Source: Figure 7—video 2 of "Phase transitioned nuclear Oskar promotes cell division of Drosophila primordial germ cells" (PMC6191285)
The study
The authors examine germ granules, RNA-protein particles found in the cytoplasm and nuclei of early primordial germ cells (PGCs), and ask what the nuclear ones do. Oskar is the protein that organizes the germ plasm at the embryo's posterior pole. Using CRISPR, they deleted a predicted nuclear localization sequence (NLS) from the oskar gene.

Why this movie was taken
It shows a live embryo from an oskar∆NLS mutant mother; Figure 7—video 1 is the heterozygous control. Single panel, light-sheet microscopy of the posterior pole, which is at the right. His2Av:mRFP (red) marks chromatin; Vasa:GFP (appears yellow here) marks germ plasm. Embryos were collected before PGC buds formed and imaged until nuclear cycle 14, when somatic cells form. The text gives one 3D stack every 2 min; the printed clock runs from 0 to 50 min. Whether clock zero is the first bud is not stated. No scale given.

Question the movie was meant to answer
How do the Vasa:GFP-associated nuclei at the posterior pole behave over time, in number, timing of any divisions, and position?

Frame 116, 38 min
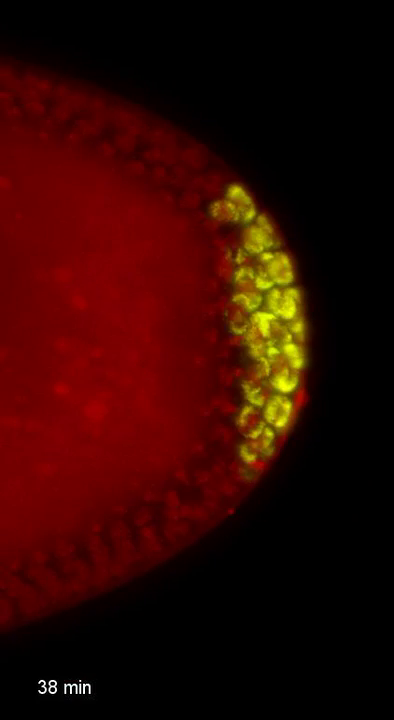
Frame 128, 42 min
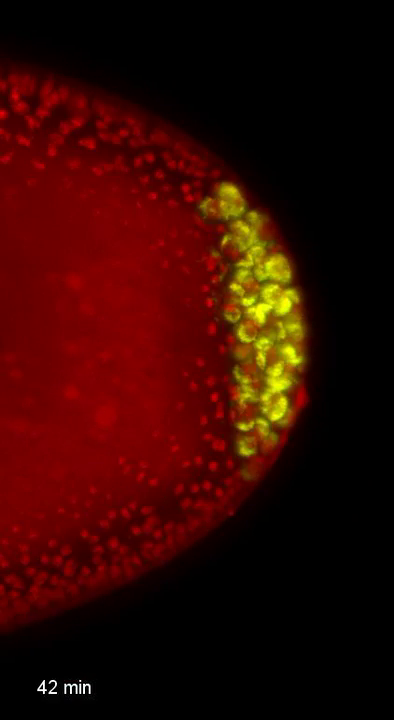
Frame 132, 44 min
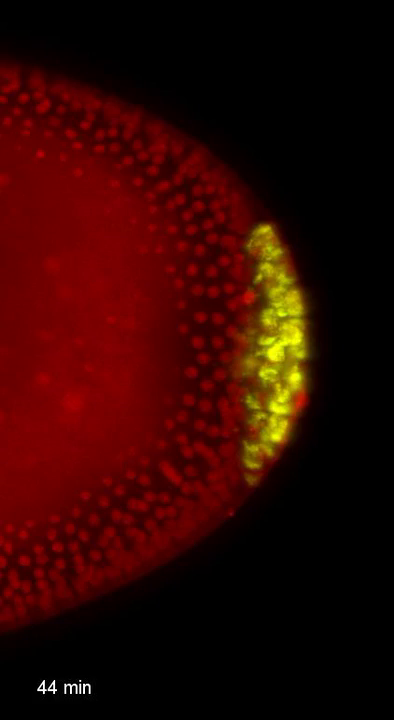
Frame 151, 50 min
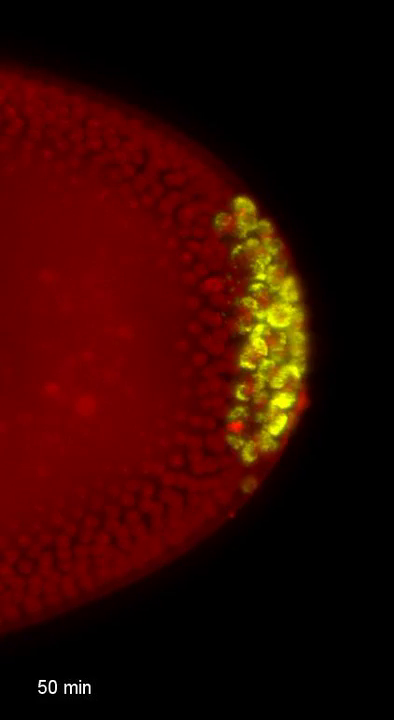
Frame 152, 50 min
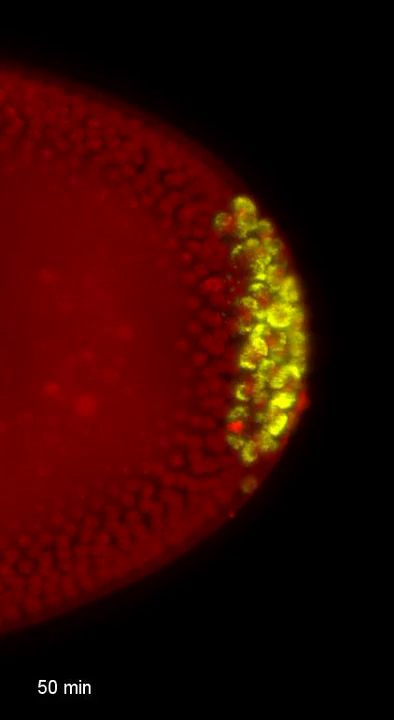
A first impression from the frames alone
Metaphase-like chromatin bar in one PGC persists for at least 4 min and shortens and brightens without separating. The frames show a bright His2Av bar with Vasa:GFP on both faces at 46 and 48 min. At 50 min it is shorter and brighter, and no daughters are seen. Most neighbouring PGC nuclei and the soma look like interphase. Syncytial metaphase normally lasts about a stack or two, so a slow or arrested PGC mitosis is plausible. Because Oskar's NLS is suspected of influencing PGC division, a prolonged mitosis would suggest a mechanism: division delayed in M phase, not only entered less often. A rotating plate or dying pyknotic chromatin could look the same.

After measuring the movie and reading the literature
One late germ cell appears caught mid-division
In one fly embryo whose Oskar protein lacks its nuclear-entry signal, one germ cell shows a dense bar of chromatin between two caps of germ plasm in the last three snapshots, spanning 4 minutes, while nearby body nuclei are in interphase; it looks like an ordinary late division cut off by the end of the movie, and an arrest was not shown.

What cannot be decided comes first: these movies hold no spindle marker, no mitosis or death stain, no outcome after 50 min and no set of timed control plates. An arrest is therefore untested, and so is any role of Oskar in it.

What is seen is one cell in one mutant embryo. At the inner edge of the germ cell cluster a dense His2Av bar lies between two Vasa:GFP caps, in 3 of 3 independent stacks (46, 48, 50 min), while the adjacent soma has returned to interphase after dividing at about 40-44 min. The 18 frames named by the first reader are repeats of those three stacks. Fixed debris aside, it is the only strong chromatin peak near Vasa at those times; the same detector finds mitotic nuclei at 40-44 min.

The details partly go against the first wording. Length is 18.5, 20.3, then 12.8 px, so shortening happens only in the last step; thickness rises slightly; and small sub-peaks at 50 min leave a beginning of separation open. The caps stay 28-30 px apart. Brightness rises while fixed debris dims, which excludes display gain, but total signal in the shown plane also rises 64%, so local tilt or a change of plane probably contributes (inference). Against that, the Vasa pattern matches well between 48 and 50 min.

Germ granules gather at pole-cell centrosomes (PMC6986870), so a bar between two caps is best read as a plate on a bipolar spindle (inference). Death or overlap of separate cells is less likely but not excluded.

Four minutes is only a lower bound: the image jumps at 44 min and recording stops at 50. Syncytial metaphase is a poor yardstick, since the source says cellularised PGCs divide more slowly than soma. The one possible control case is condensed at 58 and 60 min, then perhaps two daughters, but crowding makes it ambiguous. A second bar in the mutant, at 36-38 min and gone by 40, is not certainly a PGC.

The paper already reports fewer, slower and asynchronous mutant PGC divisions from counts in two embryos per genotype. It does not time mitotic phases. No PGC metaphase duration turned up in the searches, and Su et al. 1998 could not be read.

Verdict: a real late mitosis-like figure, most simply a normal asynchronous division truncated by the recording. Timing many plates of both genotypes in the original stacks would test M-phase delay.

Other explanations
Shares exclusive with the best reading (60%): 
(1) M phase abnormally long or arrested because nuclear Oskar is missing, 12%. For: no resolved separation over 4 min; mutant PGCs divide slowly and Apc7 and Cdc16 are in the Short Oskar IP. Against or missing: 1 cell, 3 samples, both ends unrecorded; no duration distribution in either genotype. 
(2) Dying, pyknotic chromatin, 15%. For: compacts and brightens at 50 min. Against: ordered bar, two caps that stay put, no visible fragments. Decisive stains absent. 
(3) Overlap of a nucleus lying between two separate Vasa-bearing cells, 13%. For: a single view, bar abuts the soma, plane jump at 44 min. Against: brighter than all neighbouring somatic nuclei, and caps flank it in all three stacks. 
Not exclusive: (4) tilt or plane change explains the shorter, brighter bar at 50 min, about 60%. For: in-plane signal up 64% with cap spacing nearly constant. Against: Vasa pattern is well matched between 48 and 50 min (0.94, shift 1,0), so no large whole-embryo plane jump; it would have to be local. 
(5) Repeated frames: real, reduce 18 frames to 3 samples, but do not make the bar.

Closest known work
Nearest: PMC6191285 (the source, opened): same experiment; reports fewer, slower, asynchronous mutant PGC divisions from counts. Left as new: only one followed chromatin bar of at least 4 min. 
PMC6519790 (opened): counts PH3-positive pole cells per embryo at stages 7-9 including y w controls; Nanos maintains mitotic quiescence with Cyclin B as a target. Same: single out-of-phase mitotic pole cells scored; differs: later stage, fixed, no duration. 
PMC6986870 (opened): germ granules gather at centrosomes by dynein; supports caps as poles, no timing. 
PMC12352277 (opened): asynchronous nuclear division and uneven Vasa in Caspar mutants; other gene, earlier stage. 
PMC4542285 and PMC9812407 (opened): PGC shape and centrosome defects, no metaphase timing in the passages read. 
Su et al. 1998, cited by the source for slower PGC cycles and stopping at NC14, was searched for and not found; not read.

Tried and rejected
First detector with a Vasa-area mask found nothing anywhere, including the visible bar and mitotic soma, so it was discarded and replaced by one that finds both. Display gain: rejected, debris dims while the bar brightens. Fixed-axis profiles suggested cap spacing growing from 21 to about 30 px; along the bar's own axis it is 28.5-30.3 px, so spindle elongation is not supported. A fixed threshold made the bar seem to grow from 46 to 48 min because it kept only part of it at 46; half-maximum widths replaced it. The bright nucleus at (247,296), 44 min, lacks Vasa caps and sits at the soma edge: not a second case. Late control search: after about 74 min somatic glare prevents scoring, so absence there is not evidence.

